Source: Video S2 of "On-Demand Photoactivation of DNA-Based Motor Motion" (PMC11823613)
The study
No cells are filmed. The authors coat silica beads (5 µm) with DNA "legs" that can bind RNA "fuel" on a gold-coated chip. RNase H cuts RNA only when it is paired with DNA. The fuel is covered by a photocleavable RNA blocking strand, which 375 nm light cuts. They test how beads behave at different levels of unblocking.

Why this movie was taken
It is the intermediate condition of a 0%, 30% and 100% UV activation series, with RNase H present. Panels: brightfield (left), Cy3 fluorescence (centre, red), merge (right). Cy3 is on the RNA fuel and is quenched by BHQ2 on the blocking strand, so it reports unblocked fuel; signal is lost where fuel is cut and released, and can also fade by photobleaching. UV is given to a defined region; its timing within the recording is not stated. 100× objective, one frame per 10 s, about 30 min; printed clock is min:s. Scale bar length is not stated for the movie.

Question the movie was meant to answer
With partial UV activation, how do the beads move, if at all, and what happens to the Cy3 signal over time?

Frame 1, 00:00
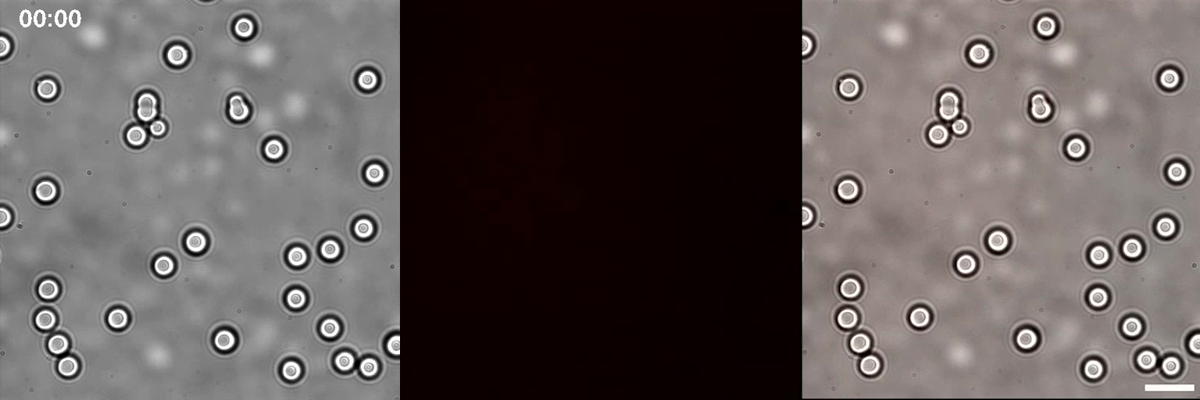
This is a cell-free motor: silica beads carrying many DNA legs rest on a gold-coated chip covered with RNA fuel. When legs pair with exposed fuel, RNase H can cut the RNA strand of the hybrid, freeing those legs to bind intact fuel nearby. Because the spent track cannot be bound again, motors of this "burnt-bridge" type are known to be biased toward fresh fuel, and the many legs must release and rebind in turn without the bead either detaching or stalling. Here an RNA blocker covers the fuel; an RNA–RNA duplex gives the legs nothing to pair with and is not an RNase H substrate. Cutting the blocker with 375 nm light should expose fuel and separate Cy3 from its quencher. The test is whether partial unblocking gives enough footholds for motion.

At 00:00 most fuel appears still blocked, since Cy3 is almost dark. A barely raised patch left of centre in the fluorescence panel could be a little exposed fuel, incomplete quenching or uneven illumination. The beads sit mostly singly, with a few touching groups, all sharply focused near the surface. One frame cannot show whether they are tethered by legs, merely settled, or moving.

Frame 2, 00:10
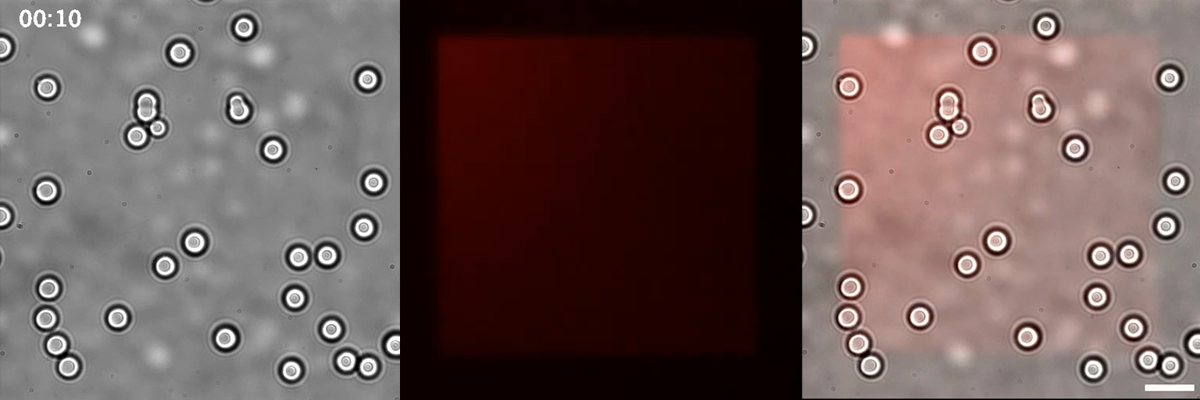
UV has now unblocked part of the fuel: within one 10 s interval, Cy3 rises across a square region while the chip around it stays dark. Cutting the blocker probably leaves short fragments that fall off, carrying BHQ2 away and leaving single-stranded RNA for the legs. The square's fairly sharp edge fits fuel anchored to the gold, which cannot spread. Cy3 is strongest toward the upper left and weak on the right, so footholds may be denser there, although uneven UV or excitation light could give the same gradient. The signal alone does not verify 30% unblocking.

Directed motion is not evident. Most beads hardly move, and a few shift by a fraction of a diameter. The largest shift is by a bead just outside the square on the right, where fuel should still be blocked, so it is probably Brownian drift of a loosely held bead. Small shifts inside therefore cannot yet be credited to RNase H, and no dark cleared tracks are visible.

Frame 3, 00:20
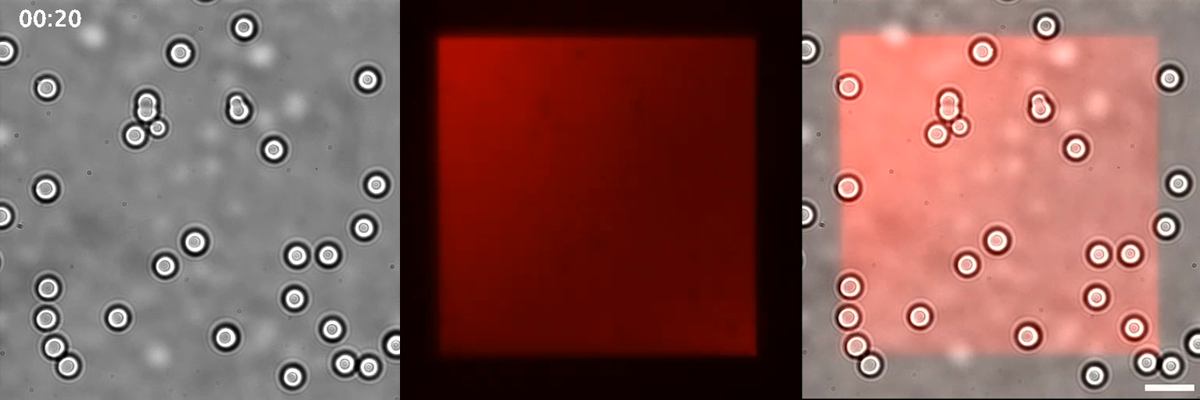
Fuel is still being unblocked: Cy3 rises by more than in the previous 10 s and stays confined to the square. Either UV cutting is continuing or already cut blocker fragments, with their BHQ2, are still dissociating; the frames cannot separate these. Net gain means unquenching outpaces any loss to RNase H or bleaching. The upper-left bias persists, so exposed fuel or illumination remains uneven.

Faint Cy3 dips now sit beneath several beads, at their current positions and without trails. RNase H could be cutting fuel where legs have engaged, but a bead blocking UV or disturbing the fluorescence light would give the same dip, which may simply have been too dim to see before.

Beads inside the square remain nearly in place, with shifts well below one diameter. A bead just below it, over presumably blocked fuel, moves further, again favouring Brownian motion over motor-driven travel. Exposing fuel has not visibly started translocation yet.

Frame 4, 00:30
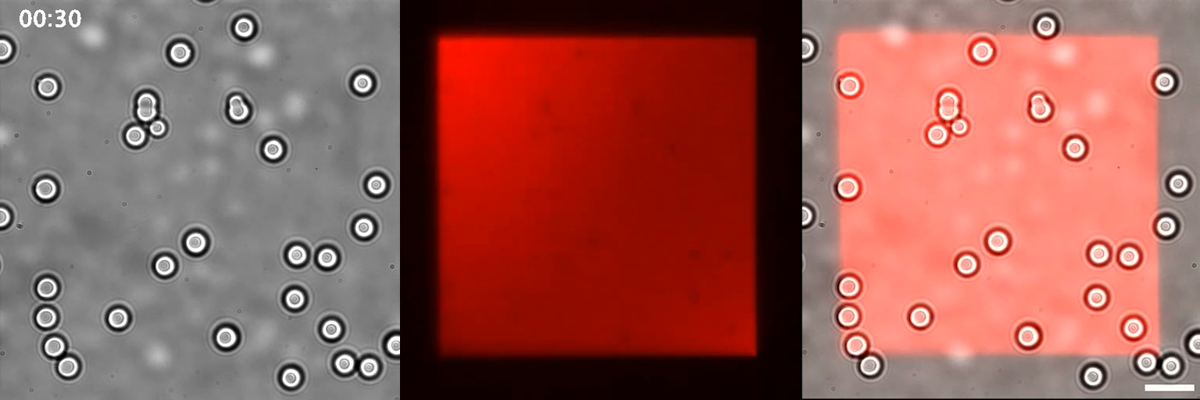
Partial unblocking continues without obvious slowing: Cy3 rises again across the whole square, including its weaker right side, while the surrounding chip stays dark. More fuel is therefore losing its BHQ2-bearing blocker than is being lost to RNase H or bleaching. The brightest upper-left part is near the top of the display range, so further gain there may be hidden.

The local Cy3 dips are easier to see and still match the beads, including those in the upper cluster and the pair at lower right. Signal within the dips has risen too, so any cutting beneath the beads has not outpaced unblocking. Shading by the bead remains at least as likely, and no dip has stretched into a trail.

Beads inside the square stay almost in place. The clearest shift, about a quarter of a diameter, belongs to a bead just outside its upper right edge, where Brownian drift is the simpler explanation. Legs inside may already be binding fuel and holding beads, but the frames cannot show this.

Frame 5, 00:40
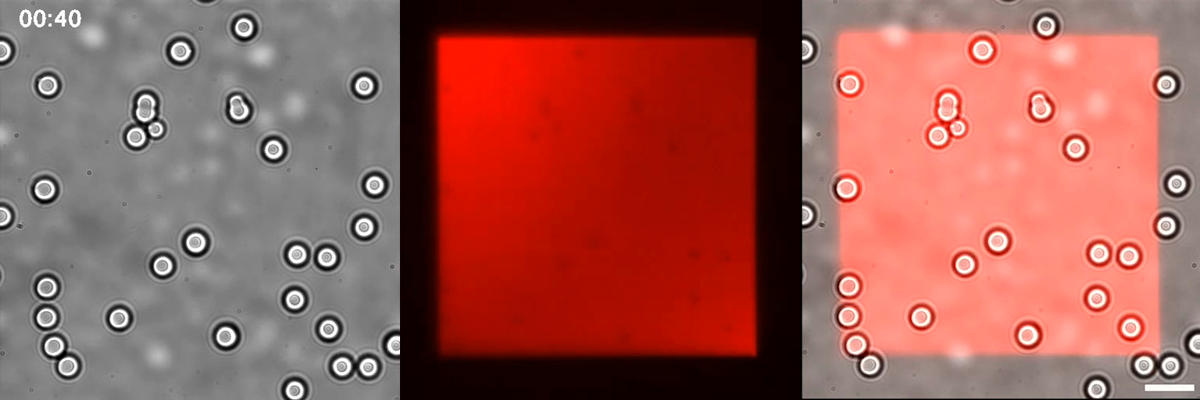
Unblocking is now slowing sharply: Cy3 still rises across the square, but where the display is not near its maximum the gain is only about a third of that in the previous 10 s. The UV dose has probably ended or nearly ended, with the last cut blocker fragments leaving; exhaustion of blocked fuel is less likely if this is a partial dose. Exposed fuel still increases faster than RNase H cutting and bleaching remove signal. The lower-right corner is also bright, so the unevenness is not a simple fall-off from the upper left. Patchy UV or excitation light may explain it as well as differences in foothold density.

Cy3 dips can now be made out beneath more of the beads, including the isolated pair near the centre. They remain compact and under the beads, and many stay about 8% below their surroundings as those brighten, as shading would. Their appearance does not show that cutting has begun.

Beads inside the square shift by about a tenth of a diameter at most. The bead just below it moves roughly half a diameter, away from the exposed fuel, which fits Brownian drift rather than burnt-bridge motion. Legs inside may be holding beads in place, but this remains a guess.

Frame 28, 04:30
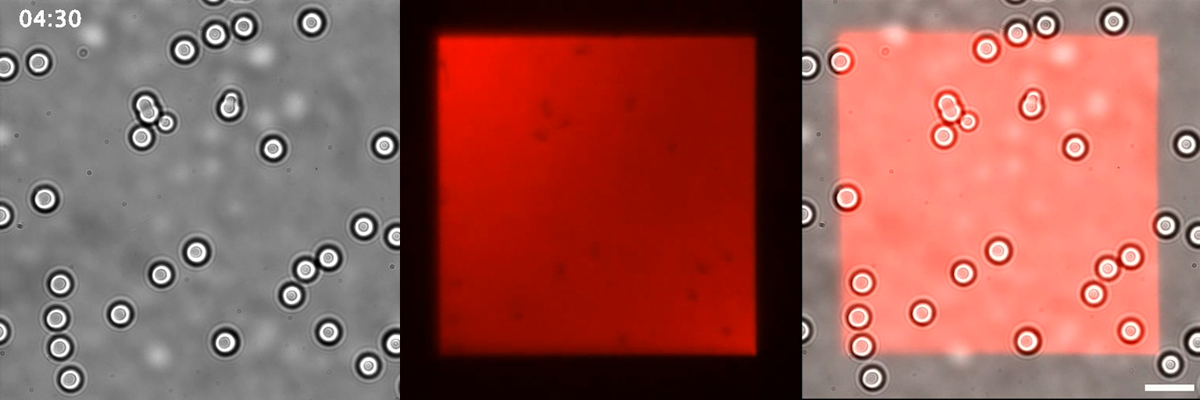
Unblocking has ended: Cy3 gains little after 00:40, then slowly fades across the square. Most of that fade is probably photobleaching, because it includes areas no bead has visited, where RNase H has no DNA-paired fuel to cut.

Under the upper cluster, the Cy3 dips have sharpened while their surroundings dimmed. Fixed shading would scale with the background, so local cutting by RNase H is now somewhat more plausible, though beads settling closer could look similar. Some dips are slightly drawn out, but none forms a trail.

Most beads inside creep by less than half a diameter. One in the lower right moves about three-quarters, and one on the upper left edge about one, both gradually. Several beads over blocked fuel wander two or more diameters, or enter and leave the field. This contrast suggests legs are holding beads on exposed fuel, with at most slow motor stepping, but some outside beads also stay put, probably stuck nonspecifically.

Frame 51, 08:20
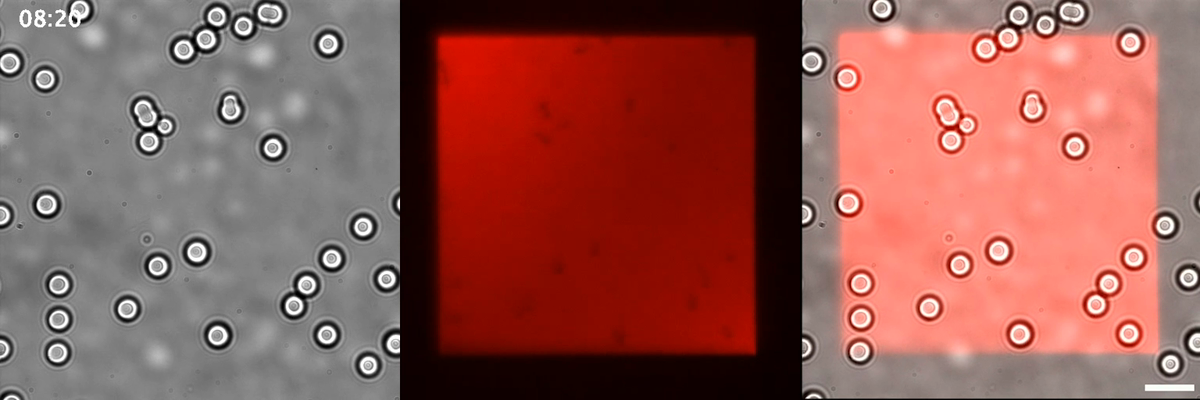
Beads on exposed fuel now appear to creep slowly and non-uniformly, as motors might when limited by sparse footholds. Inside the square some stay put, while others shift by about a third to two-thirds of a diameter in differing directions. The bead on the upper left edge has reversed: having crept up that edge, it now comes back down by about three-quarters of a diameter.

As it does so, the upper-left bead leaves a Cy3-poor strip along the edge behind it. The dip under the lowest bead of the upper cluster has also lengthened along that bead's path, spanning its old and new positions, and a bead in the lower right leaves a fainter strip. Shading would simply follow a bead, so lasting loss of Cy3 where legs have been favours RNase H cutting, though these marks are short and the weakest are faint. No long cleared track has formed.

A bead from the blocked area above reaches the square's upper right edge by 05:50 and then slows, perhaps as legs catch fuel, while other outside beads leave or enter the field. This single case could be chance.

Cy3 keeps fading across unvisited areas too, which still points to bleaching, with no sign of renewed unblocking.

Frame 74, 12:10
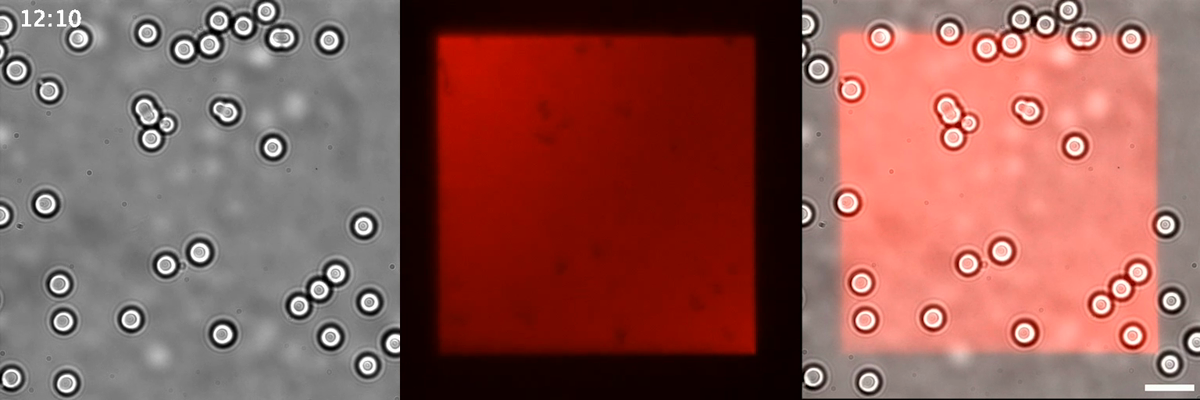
Beads on exposed fuel remain mostly held: several stay put, while others creep by up to about two-thirds of a diameter. Many movers, on both exposed and blocked fuel, now share a bias toward the lower right. Stationary beads rule out stage drift, so weak flow or tilt may be pushing loosely attached beads, which weakens my earlier reading of this creep as motor stepping.

Retention at the edge is mixed. A bead arriving from blocked fuel above slows at the upper boundary after 09:40, perhaps as legs bind, but the lower-left edge bead moves off onto blocked fuel by more than a diameter, opposite to a bias toward fresh fuel. A touching pair pivots after 10:50, possibly around an anchored bead.

The lengthened dip under the upper cluster persists, and the upper-left edge bead has a short dark streak behind it. Lasting local loss of Cy3 still favours some RNase H cutting, but no long track forms. Background fading continues, probably bleaching.

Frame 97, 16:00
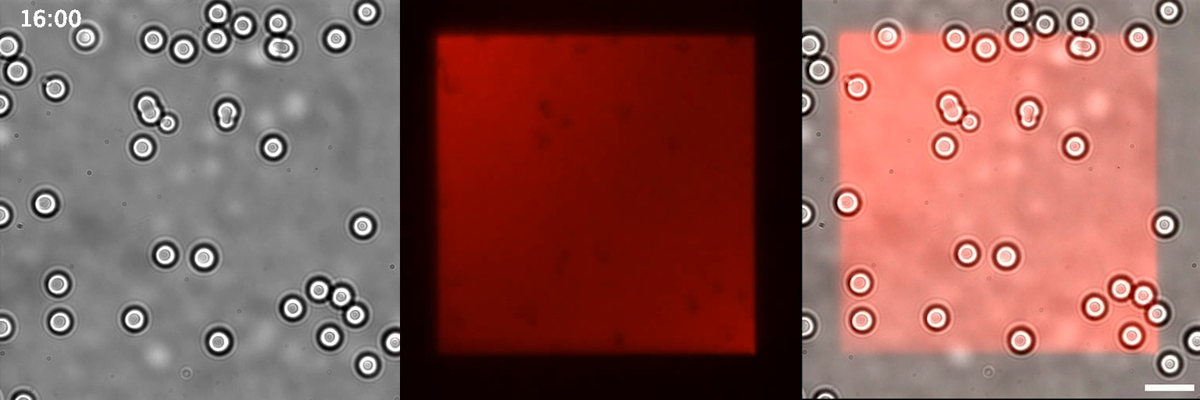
Beads on exposed fuel still behave as if intermittently held. The outer bead of the lower-right chain shifts by 12:50, pauses, then moves again after 14:40, about one diameter in all. A neighbour from blocked fuel drifts to the right boundary and joins the chain. Stop-and-go motion would fit legs catching and releasing, but bead–bead contact could also do it. The spots this outer bead leaves keep no detectable Cy3 loss, so cutting is not shown to drive its travel.

Other beads inside stay put or creep by up to about half a diameter, now in several directions. That weakens my suggestion of one shared push toward the lower right and leaves constrained Brownian motion or weak motor stepping. Two beads over blocked fuel leave at the bottom, so retention remains poorer there.

The touching pair rocks but turns on through sideways, and by 15:20 its smaller end points opposite to where it began: a half turn since 10:50, with hardly any travel. Its Cy3 dip changes shape with it, as shading would. In contrast, the upper-left bead has left the edge and started inward, and the strip it crossed stays dark, about 15% below its surroundings. Loss that outlasts the bead there supports local RNase H cutting. Background fading continues, probably by bleaching, and the cleared strip is only about one bead diameter long.

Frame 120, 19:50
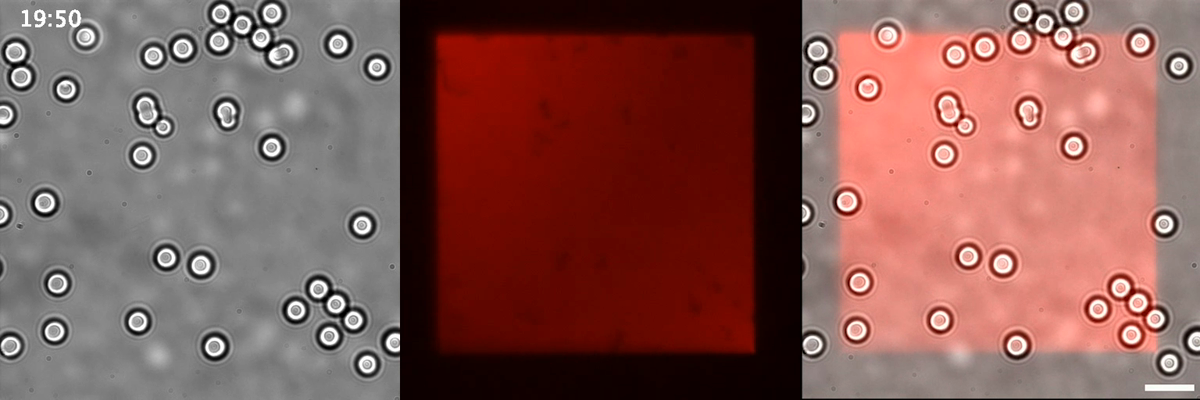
Legs on exposed fuel probably still hold most beads, allowing only slow stepping or constrained Brownian motion. Inside the square, several beads stay put and others shift by up to about half a diameter in differing directions. Over blocked fuel just beyond the right side, one bead wanders more than two diameters, though some neighbours remain stuck.

Where some beads have crept, fuel has been lost locally. As the lowest bead of the upper cluster creeps downward, its old Cy3 dip stays behind, about 6% below its surroundings. The upper-left bead moves about half a diameter inward, and its Cy3-poor strip now bends from the edge toward the interior along the path it took, still more than 10% darker than its surroundings in the part already vacated. Unvisited areas vary by only about 1%, and shading would leave nothing behind, so RNase H cutting is the likely cause. The bead also moves away from the stretch it has cleared, as a burnt-bridge motor should, though one path cannot exclude chance.

The touching pair swings sideways and back upright, and its dip turns with it, so shading also contributes. A bead at the top boundary moves inward after 18:30, but one entry does not establish attraction to fresh fuel. Cy3 keeps fading broadly, probably by bleaching.

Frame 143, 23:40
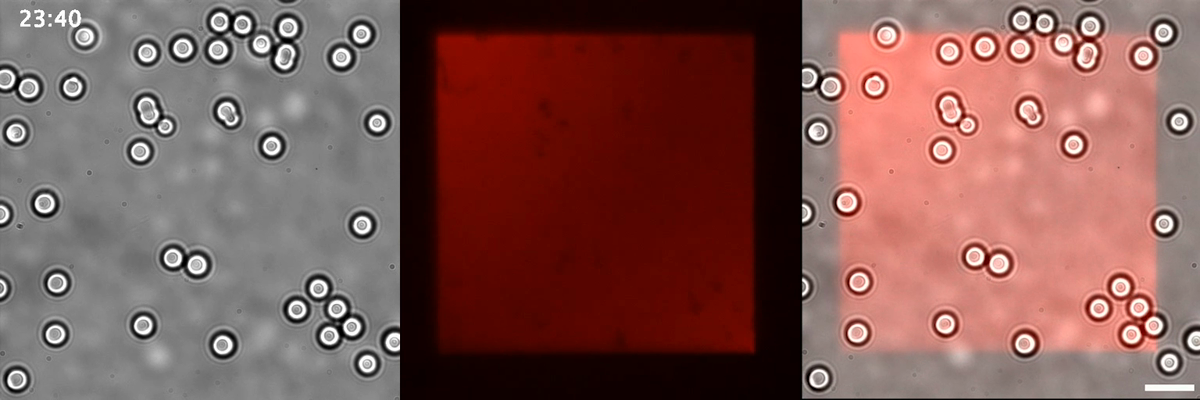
Legs on exposed fuel probably still restrain the beads, and their movement is still not clearly motor-driven. Inside the square, the lower-left edge beads and most of the lower-right group hardly shift, while others creep by about a quarter to a third of a diameter. The two central beads close in on each other until they touch, which weak stepping or constrained Brownian motion could both produce.

Beads on blocked fuel move further, several by one to two diameters and mostly downward, with one entering from the top. That shared direction revives weak flow or tilt as a cause; beads on exposed fuel follow it less, although some outside beads also stay stuck.

The lowest bead of the upper cluster stops advancing and edges back, yet its old Cy3 dip persists between it and its neighbours. The upper-left bead creeps further inward, and the dark, bent strip behind and under it now measures about two bead diameters, some 10 µm. Both marks match the beads' own paths, which favours limited RNase H cutting; they remain isolated and do not grow into long tracks. Broad Cy3 fading continues, probably by bleaching.

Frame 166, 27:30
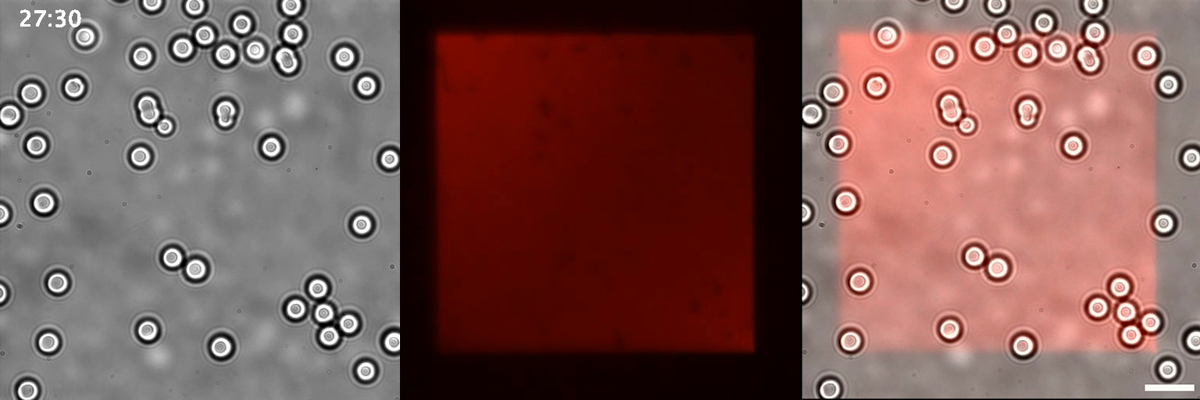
Beads on exposed fuel probably remain held by many legs. Within the square most hardly shift, and the others creep by up to about half a diameter in differing directions. One bead in the lower-right group edges toward the interior after 25:40, while its neighbours stay fixed. This could be weak RNase H-driven stepping, but also a loosely bound bead rearranging.

Outside, one bead runs down beside the right boundary and slows after 25:40. Others drift one to two diameters, several downward, and new beads enter from the top, so weak flow or tilt still seems likely on blocked fuel. Beads also come up to the top and left edges, but arrival by drift does not show capture.

The touching pair rocks back and forth without sustained rotation in this interval, as a tethered doublet would.

The lowest bead of the upper cluster moves slightly down again, while the patch it left earlier stays Cy3-poor, and the bent strip behind the upper-left bead persists too. Neither spot has recovered, as expected if RNase H has removed the dye-bearing fuel. Cy3 fades a little more across unvisited areas, probably by bleaching, with no long cleared track.

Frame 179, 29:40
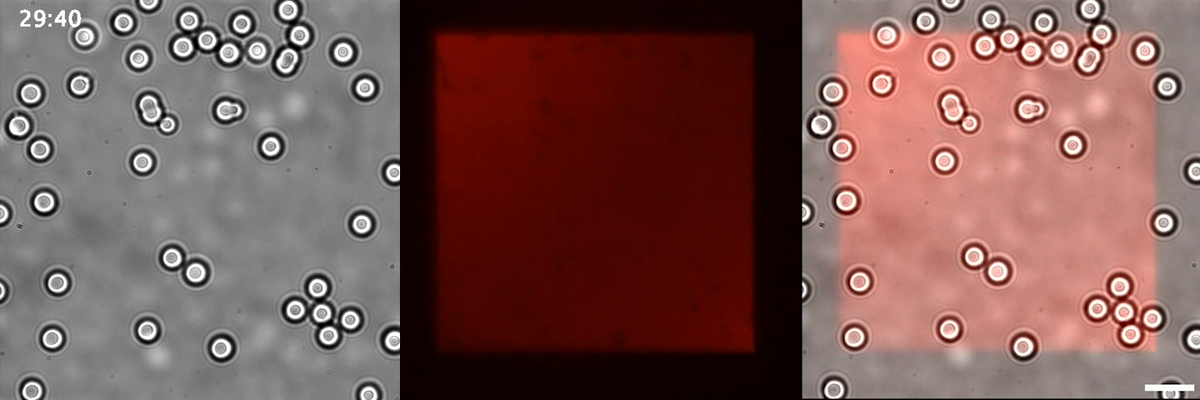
Under partial unblocking, the beads end the movie probably still held by their legs, with no sustained, clearly motor-driven travel. Inside the square the central pair and most of the lower-right group hardly move, and others creep by up to about a quarter of a diameter in differing directions. Near and beyond the borders, several beads shift by half to one diameter, mostly downward, still fitting weak flow or tilt over blocked fuel.

The touching pair stays upright until 28:40, then swings sideways by 29:20. Its Cy3 dip turns with it, as shading or close contact would. In contrast, the patch left by the lowest bead of the upper cluster stays about 7% darker than its surroundings, and the bent strip behind the upper-left bead 11–16% darker, though no bead is centred over the vacated parts. A fainter patch also marks where a lower-left interior bead once sat. Limited RNase H cutting is therefore likely, but only over stretches of a bead diameter or two.

Cy3 dims only slightly more, consistent with bleaching. Thirty percent activation thus appears to favour retention and slow creeping over running. A few creeping beads probably consume fuel as they go, although showing that cutting drives their steps would need a no-enzyme control.

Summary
Silica beads rest by DNA legs on a chip of RNA fuel. Blocked fuel offers the legs nothing to pair with. 375 nm light cuts the blocker, exposing fuel for legs to bind and RNase H to cut once paired. Cy3 is almost dark at 00:00, rises across a square from 00:10, slows sharply by 00:40 and peaks near 01:10, so unblocking is over within about a minute. Cy3 then fades steadily, to about 40% of its peak by 29:40 where no bead goes, so bleaching probably dominates.

Most beads inside the square stay almost in place or creep with pauses. A few go further over 30 minutes: one in the lower-right group ends about 2.7 diameters (13 µm) from its start, and several others 1–1.6 diameters. Many beads on blocked fuel wander or drift further, though some there are stuck. Probably many legs hold beads on exposed fuel while sparse footholds limit stepping. Cy3-poor marks outlast the beads that made them at several places, the longest a bent strip of about two diameters behind the upper-left bead, so limited RNase H cutting is likely.

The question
The movie answers it largely. With partial activation, beads are mostly retained: compare 00:30, 08:20, 19:50 and 29:40, where the lone bead in the square's upper right stays put while the lowest bead of the upper cluster creeps about one diameter. The companion movies support this: beads in the same central area end a median of about 2.4 µm from where they started here, against about 4.5 µm at 0% activation, where Cy3 stays dark, and about 6 µm at 100%. Cy3 rises quickly, then fades broadly. Only a few short cleared marks form, whereas at 100% long, tangled tracks cover about a fifth of the square. The dips have two causes: a shallow one that travels with each bead, as shading or contact would, and a lasting one along some paths. The movie does not establish that cutting drives the creep: the bead that moves furthest inside leaves no detectable mark, and weak flow, tilt or constrained Brownian motion could contribute. Nor does it verify 30% unblocking. A no-enzyme control is needed.

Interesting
1. Beads are caught at the square's border: one lies just inside the top at 00:30, about nine by 29:40. Five beads followed across the top or right edge make far smaller steps once inside and stay there, so legs probably bind on first meeting exposed fuel. Confidence is moderate to high for capture, lower for its cause, since crowding could add to it. Test: reverse the tilt or flow, and use legless beads.

2. Neighbouring beads on the same exposed fuel differ: some stay fixed, some creep and leave a Cy3-poor mark, and the furthest mover leaves none. Leg density, local unblocking or nonspecific sticking may vary, and some motion may be passive. I am confident of the difference, not its cause. Test: measure legs per bead, calibrate local unblocking, and add DNase to see which beads release.

3. The touching pair keeps still in angle until 10:50, then swings through about three-quarters of a turn, net, by 29:40, with large reversals and hardly any travel. One bead may be anchored by legs while its smaller or partly stacked partner swings. Confidence is moderate for an anchored pivot, low for motor torque, since Brownian rocking could also add up to such a turn. Test: track its angle at higher frame rate with and without RNase H; Brownian rocking should persist without enzyme.

